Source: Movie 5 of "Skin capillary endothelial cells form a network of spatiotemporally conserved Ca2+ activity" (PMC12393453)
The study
The authors use two-photon microscopy to film calcium in capillary endothelial cells of the paw skin of living, anaesthetised adult mice, return to the same cells days to weeks later, and test what the gap junction protein Connexin 43 (Cx43) does.

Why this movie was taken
It follows one capillary region in a mouse whose endothelial cells lack Cx43 (Cx43cKO, tamoxifen-induced). Left: Day 0, one week after the first tamoxifen dose. Right: the same region on Day 14. Green is GCaMP6s, a calcium sensor in endothelial cells (brighter when calcium rises); magenta is H2B-mCherry, marking their nuclei. Each recording has 300 frames, 3.44 s apart (17 min 12 s), from a 12 µm deep stack. Scale bar 20 µm. A clock is printed at lower right. The movie ends with a still average intensity projection of GCaMP6s over the recording for each day, in a fire colour scale (purple low, white high); this is not a time point.

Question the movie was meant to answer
In endothelial cells without Cx43, how does calcium activity in the same capillaries compare between Day 0 and Day 14?

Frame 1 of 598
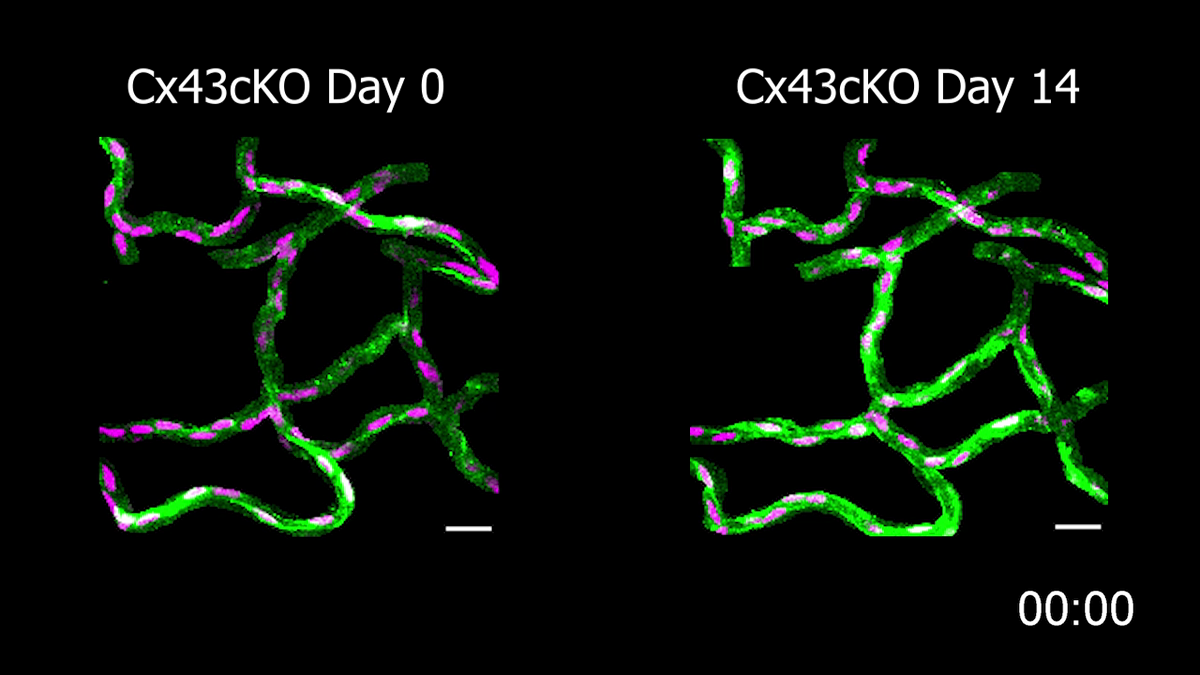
Capillary endothelial cells in the paw skin form a branching network of thin tubes, each cell stretched along its vessel with an elongated nucleus that H2B-mCherry marks. From other work, these cells raise cytosolic calcium by releasing it from the endoplasmic reticulum through IP3 receptors and by admitting it through membrane channels, in response to flow and chemical signals, then pump it back out or into stores. Calcium helps control nitric oxide production, junctions and cell behaviour. Cx43 gap junctions can pass calcium and IP3 between neighbours, so deleting Cx43 tests whether that coupling shapes each cell's activity, and whether the pattern persists over two weeks.

On Day 0, calcium is high in only a few cells, mainly along the lower loop and the upper right vessel, where GCaMP6s is bright beside dim neighbours; most of the network is near baseline. On Day 14 the same branches and junctions are recognisable, so the plexus has kept its layout, but GCaMP6s is raised in many more cells, including the central branches that were quiet. This could be more cells active at once or a longer-lasting elevation; one frame cannot separate these, and imaging differences between sessions could contribute.

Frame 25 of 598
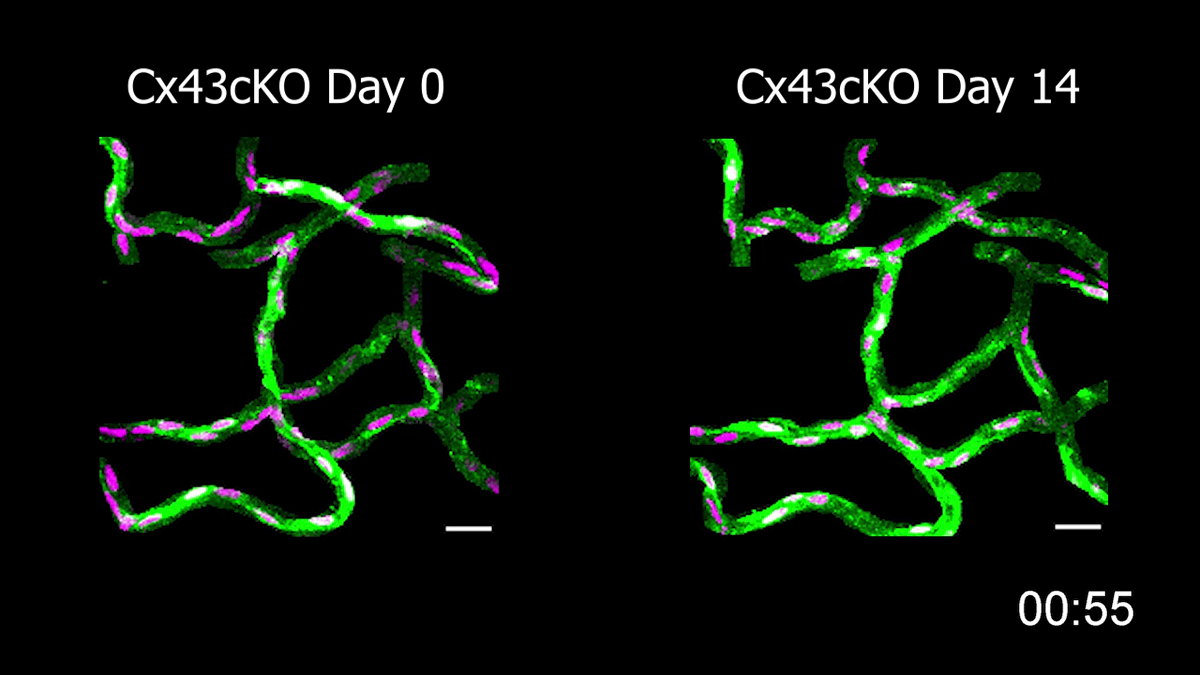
On Day 0, more endothelial cells enter a raised-calcium state, at different times and in separate parts of the network. The lower part of the central vertical vessel brightens between 10 and 20 seconds and stays bright; its middle follows at about 30 seconds and its upper part only by 55 seconds. A stretch of the upper vessel also comes on early, and a cell on the right-hand branch lights late. Meanwhile, the cell at the left corner of the lower loop dims.

A rise within about ten seconds that then holds suggests store release followed by sustained calcium entry, though the sensor cannot tell these apart. The upward delay along the central vessel, a little under 1 µm per second, could be slow spread through remaining connexins or a paracrine signal, or cells firing independently.

On Day 14, GCaMP6s stays high in much of the central network, which favours prolonged elevation there, but cells do still change: a raised strand at the upper crossing fades within 6 seconds, the right-hand arm of that crossing flashes for less than 10 seconds at 00:31, and the right end of the lower connecting branch dims. The Day 0 contrast in my first note was therefore partly a matter of timing.

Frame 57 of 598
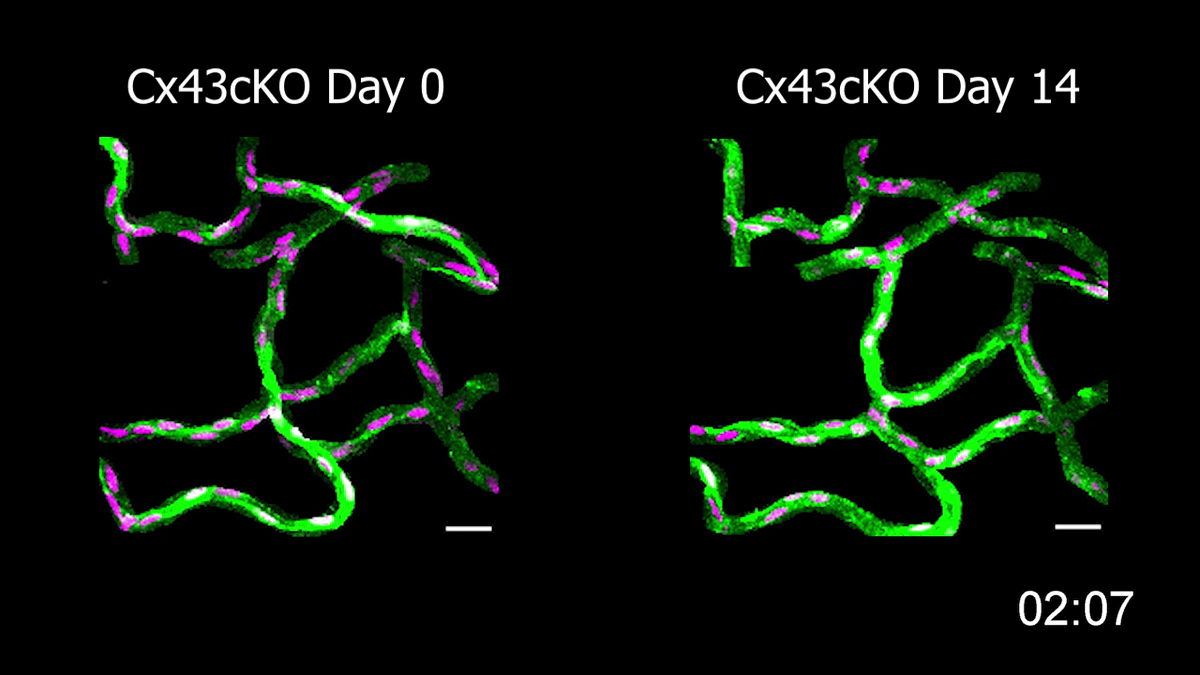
The endothelial cells now separate into two kinds of activity on both days: cells that hold calcium high for minutes and cells that pulse and recover. On Day 0, the lower loop stays bright and the right part of the upper vessel strengthens from about 01:19, while the left part of the upper vessel decays by 02:07, as does the upper central vessel, whose rise was therefore transient. The cell on the right-hand branch has largely recovered by 01:19.

On Day 14, the lower central vessel and neighbouring branches remain high, but the lower right branch loses its elevation between about 01:40 and 02:00, so a plateau can end there too. Cells where the upper vessels cross flash between 01:12 and 01:29, with one arm flashing again at 01:57, and a right-hand cell flashes from 01:22 to about 01:33. A cell at upper left pulses around 01:39 and is bright again at 02:07. Such pulses probably reflect brief store release followed by pumping, whereas persistent elevation needs continuing release or entry. The right-hand pulse leaves most of its neighbours unchanged, suggesting weak coupling, although this movie has no Cx43-intact control.

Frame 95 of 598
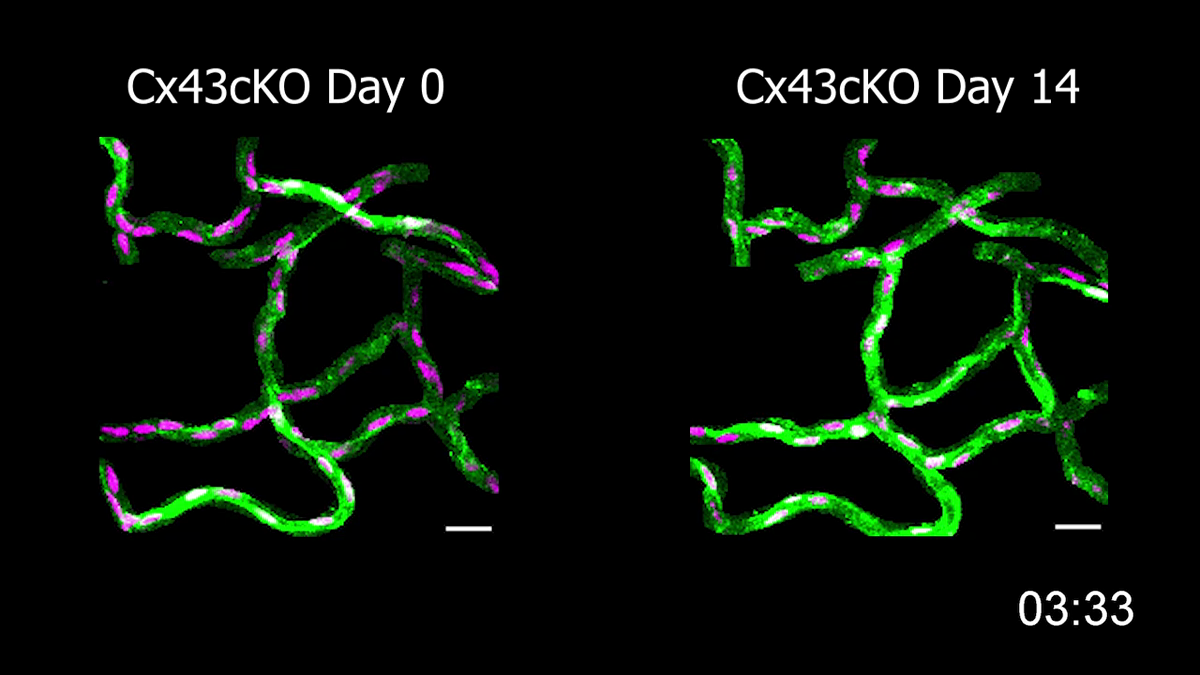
The endothelial cells now show that a calcium plateau can end and that a quiet cell can fire again, so my split into holding and pulsing cells is better read as a range of durations. On Day 0, the lower central vessel, raised since the first seconds, declines from about 02:50, while the adjoining lower loop stays high. The left part of the upper vessel, which had decayed by 02:07, is bright again from 02:21, as its far right end fades.

On Day 14, the central branches remain raised. The cells where the upper vessels cross flash again at 02:52 and fade by 03:05. Flashes there at 00:31, 01:15, 01:57 and now 02:52 come 40 to 55 seconds apart, perhaps reflecting store refilling or a recurring stimulus. The vessel to the right of the crossing has its own pulse between 02:14 and 02:31. The upper left cell recovers by 02:38; by 03:33 cells along the right-hand vessel and lower loop have risen. Neighbours thus often follow different time courses on both days, consistent with limited coupling, but not proof of it.

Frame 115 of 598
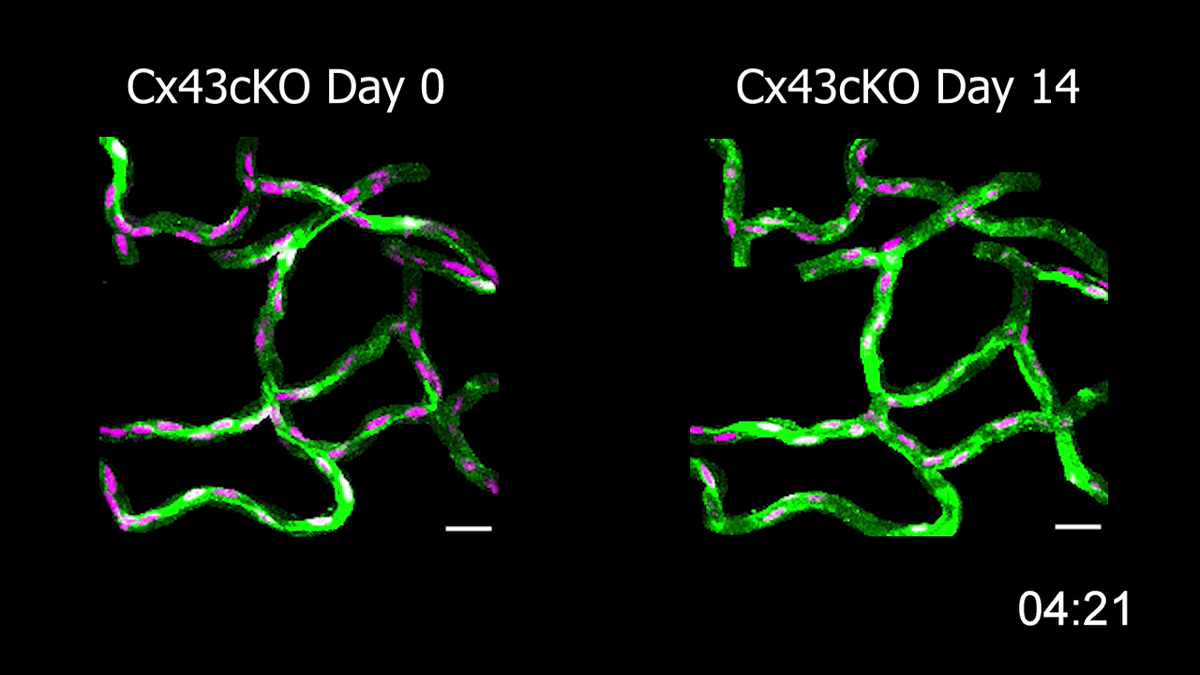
The endothelial cells keep replacing one another in the active set, with calcium clearing from some as it rises in others. On Day 0, the left part of the upper vessel loses its second elevation by 04:21, while calcium rises again at the top of the central vessel from 03:57 and along the left-hand branch from 04:04, where it had risen before in the first minute. The lower loop holds its plateau, so recruitment and recovery coexist with persistent signalling.

On Day 14, calcium in the upper right-hand vessel drops within 7 seconds of 03:33, yet the stretch just below stays high for about 30 seconds before weakening. That steep local difference supports limited exchange between neighbours. The bottom stretch of the lower loop, between its crest and its right bend, loses calcium within about 10 seconds of 03:33, whereas the central branches remain raised. The lower right branch recovers slowly from about 03:45; then, at 04:18, the junction at its top and the adjoining end of the lower connecting branch switch on together. Such a joint onset could be residual-connexin or paracrine exchange, a shared stimulus, or one cell reaching across the junction.

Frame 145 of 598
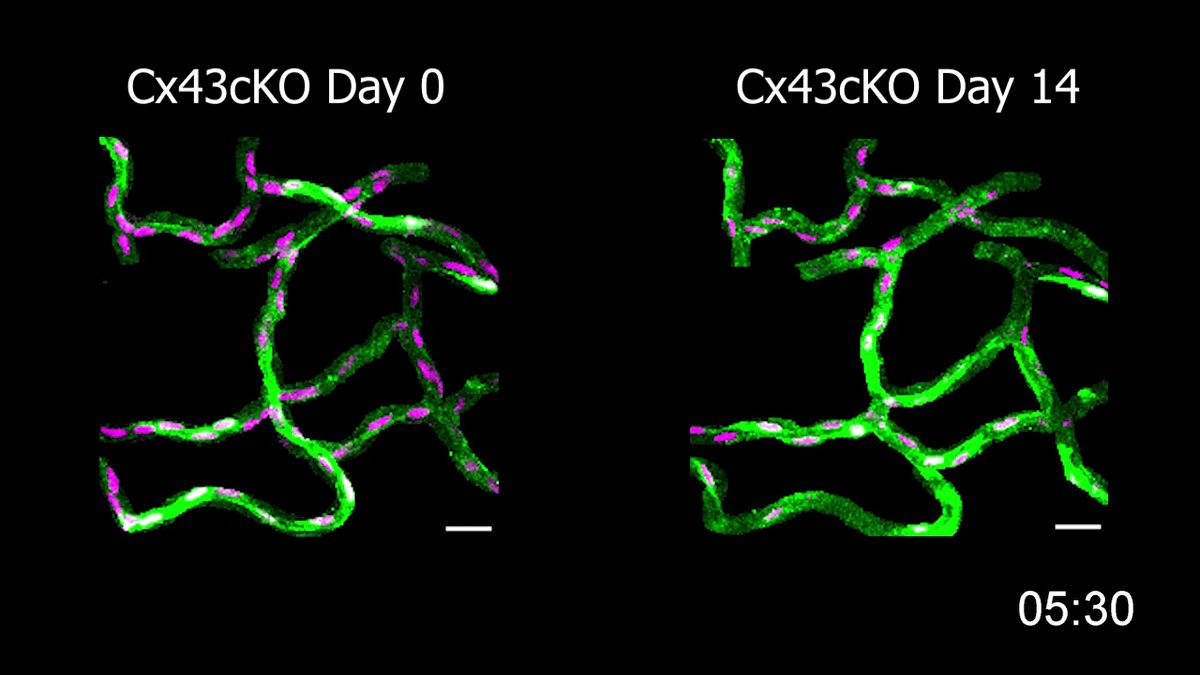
The endothelial cells keep cycling through calcium rises and recoveries, and a site that had ended a long plateau can fire again. On Day 0, the lower central vessel, which had declined from about 02:50, is raised again by 05:30, as the top of that vessel recovers. The left part of the upper vessel starts another elevation at 04:42, while the short stretch to the right of the central junction falls. The lower loop still holds its plateau, so recurring and sustained signalling continue side by side.

On Day 14, activity around the right-hand vessel appears in succession. The lower connecting branch near the lower right junction brightens by 04:28, the upper stretch of the right-hand vessel flashes at 04:31 and is mostly recovered by 04:42, and the stretch between them peaks at about 04:45. This tempers my emphasis on independent neighbours: residual connexins, a paracrine signal or a shared flow stimulus could link them, as could chance, since the order does not run steadily along the vessel. By 05:03 the lower connecting branch has largely recovered, while the lower right branch stays high until about 05:20. The central vessel stays high throughout, so the pulses add to an elevated background there.

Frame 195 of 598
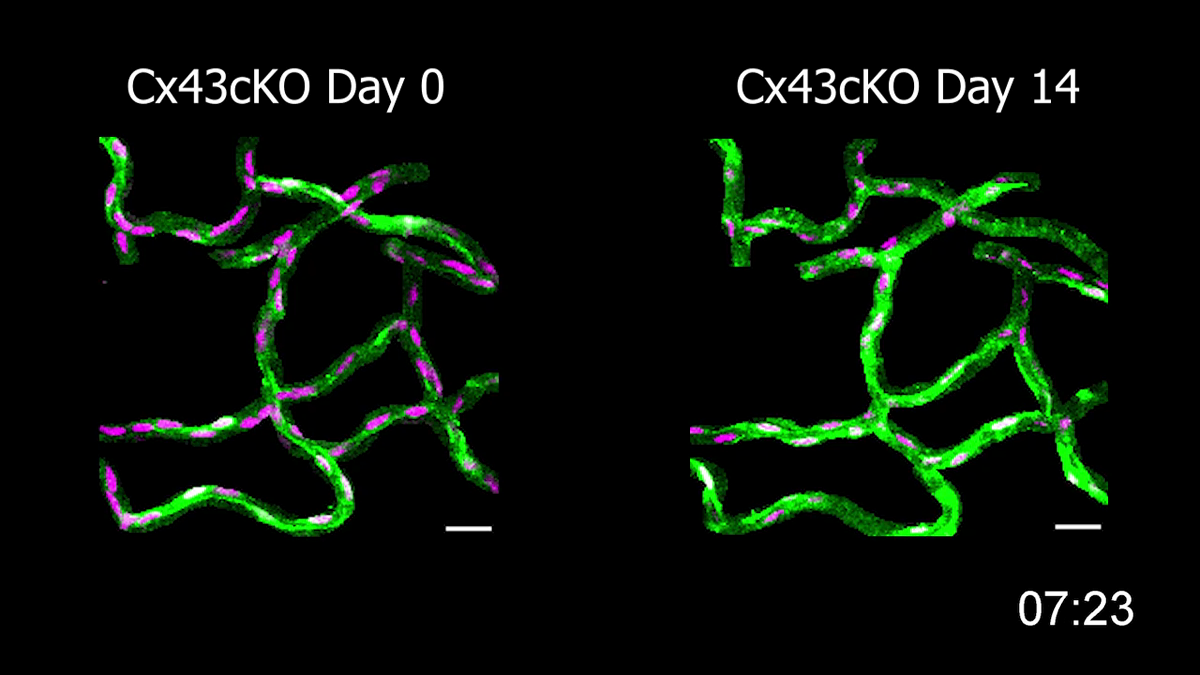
On Day 0, the endothelial cells now clear calcium even where it had been high for minutes, so much of the lower loop's long plateau also proves finite. The lower central vessel, joined by the middle of the vessel above it, holds its second elevation to about 06:35, then declines and is much dimmer by 07:00. The bend and bottom of the adjoining loop weaken later, mostly by 07:23, leaving thin strands of raised signal, while the loop's left crest stays high. This staggered fall could mean that a shared stimulus is waning, or that cells are separately closing calcium entry and pumping calcium out. The right part of the upper vessel stays raised, its far end brightening around 06:45 and then fading, and cells on the lower right branch pulse near 06:39 and rise again by 07:20.

On Day 14, the central branches remain elevated while cells around them pulse: the right-hand vessel's lower stretch at 05:44 and 06:50, and the right-hand arm where the upper vessels cross between 07:06 and 07:23. The difference between days now lies partly in persistence: central Day 14 cells keep a plateau that their Day 0 counterparts lose.

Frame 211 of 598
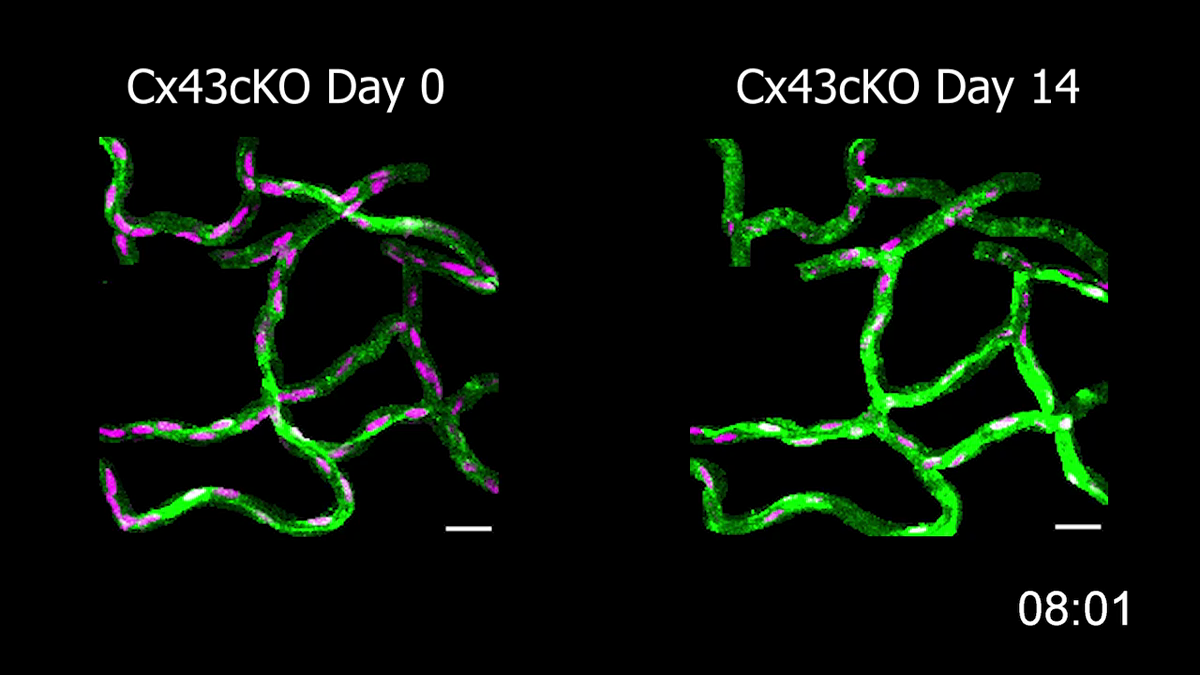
On Day 14, endothelial cells along the right-hand vessel raise calcium in close succession, so activity appears in sequence across neighbours. The lower connecting branch and the lower part of this vessel brighten at 07:44, and a strip higher up by 07:47. By 08:01 the junction below and the branch joining above are high too. A lag of about 15 seconds over tens of micrometres suits a relay through residual connexins or a paracrine signal such as ATP, but a local flow stimulus or staggered independent store release could look the same. The arm where the upper vessels cross recovers by about 07:45, so that rise was a brief pulse, while the central branches stay raised.

On Day 0, a cell spanning the central junction rises from about 07:40, as the lower right branch recovers and a strip on the right-hand vessel flickers at 07:48. The upper vessel stays active and the lower loop keeps partial elevation.

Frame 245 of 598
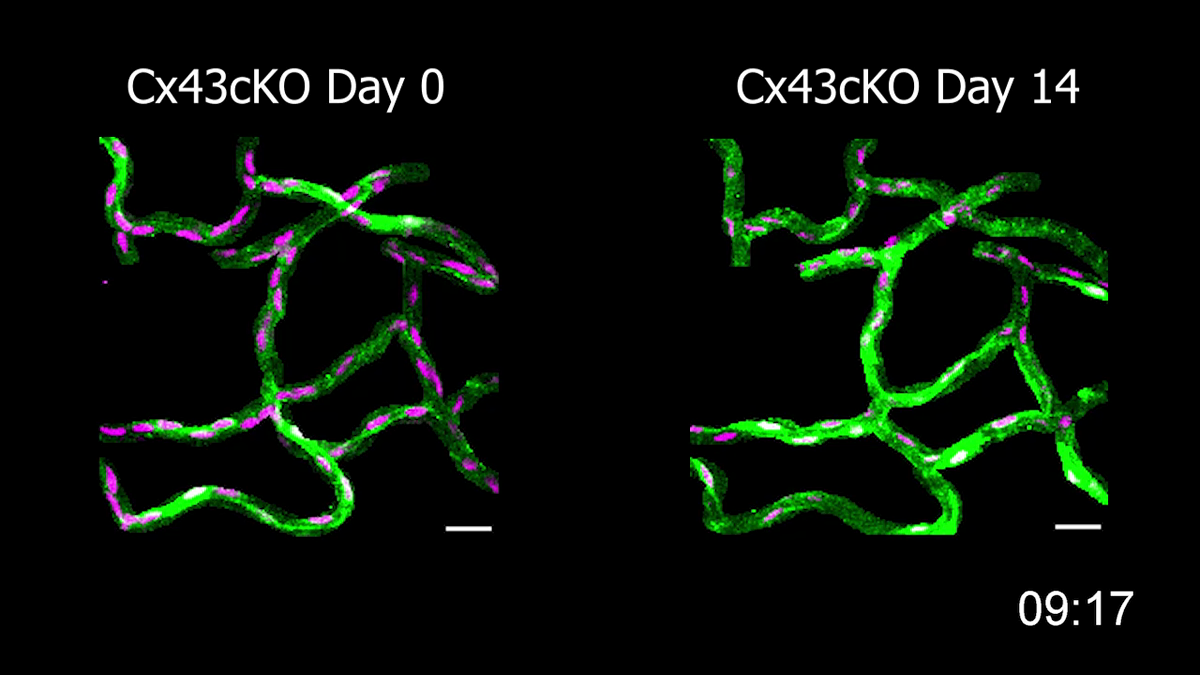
Endothelial cells along the Day 14 right-hand vessel, which raised calcium nearly together, now recover at very different speeds. The upper strip clears by 08:15, while the stretch below stays high until about 08:30 and then weakens through 08:53. The cell at the lower junction falls by 08:36, fires again between 08:42 and 08:56 and recovers by 09:10, whereas the branch beyond it is still high at 09:17. Whatever linked their onset, recovery appears to be set locally, probably by each cell's IP3 breakdown, calcium entry and pumping. Strong coupling would tend to even out such differences, so this fits limited exchange without proving it.

Elsewhere on Day 14, a strip below the upper crossing pulses at 08:39 and fades by 08:53. By 09:17 the short branch beside the upper central junction and a cell on the lower connecting branch rise, while the central plateau persists.

On Day 0, the upper vessel strengthens on both sides of its crossing and the upper left branch becomes active, but the cell above the central junction has recovered. The lower loop remains partly elevated, so Day 0 cells also sustain signals, but over fewer branches.

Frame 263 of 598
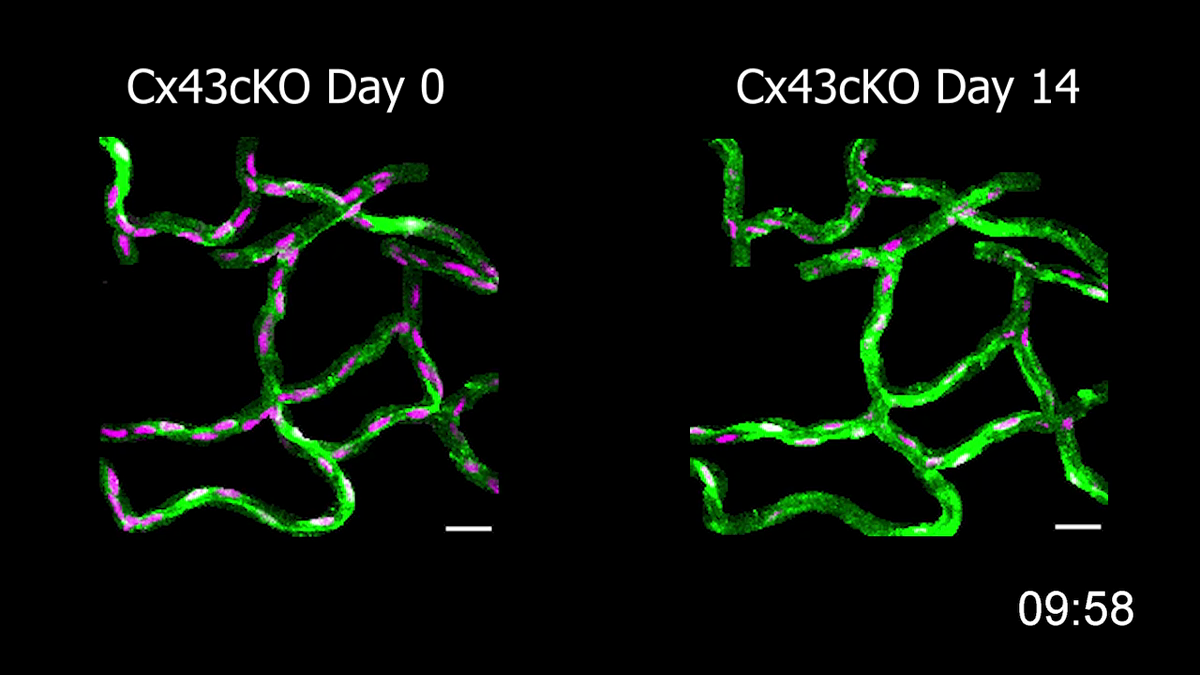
On Day 14, endothelial cells at several separate sites become active around a central plateau that persists. The short branch beside the upper central junction loses part of its rise by 09:24. The cell at the lower right junction rises from 09:24, peaks at 09:31 and is back down by 09:44. The upper stretch of the right-hand vessel then rises at 09:34 to 09:41 and is still partly raised at 09:58, and the vessel just to the right of the upper crossing brightens from 09:44 and holds, its sharp outer end probably marking one cell's border. Its neighbour along the crossing's right-hand arm pulses at 09:55. A relay between these sites is possible, but the tissue between them shows no travelling front, so separate store releases or a shared stimulus fit as well.

On Day 0, the upper left cell holds its elevation while the left part of the upper vessel weakens. A narrow strip along the right-hand vessel is raised by 09:58, and the lower loop stays partly elevated.

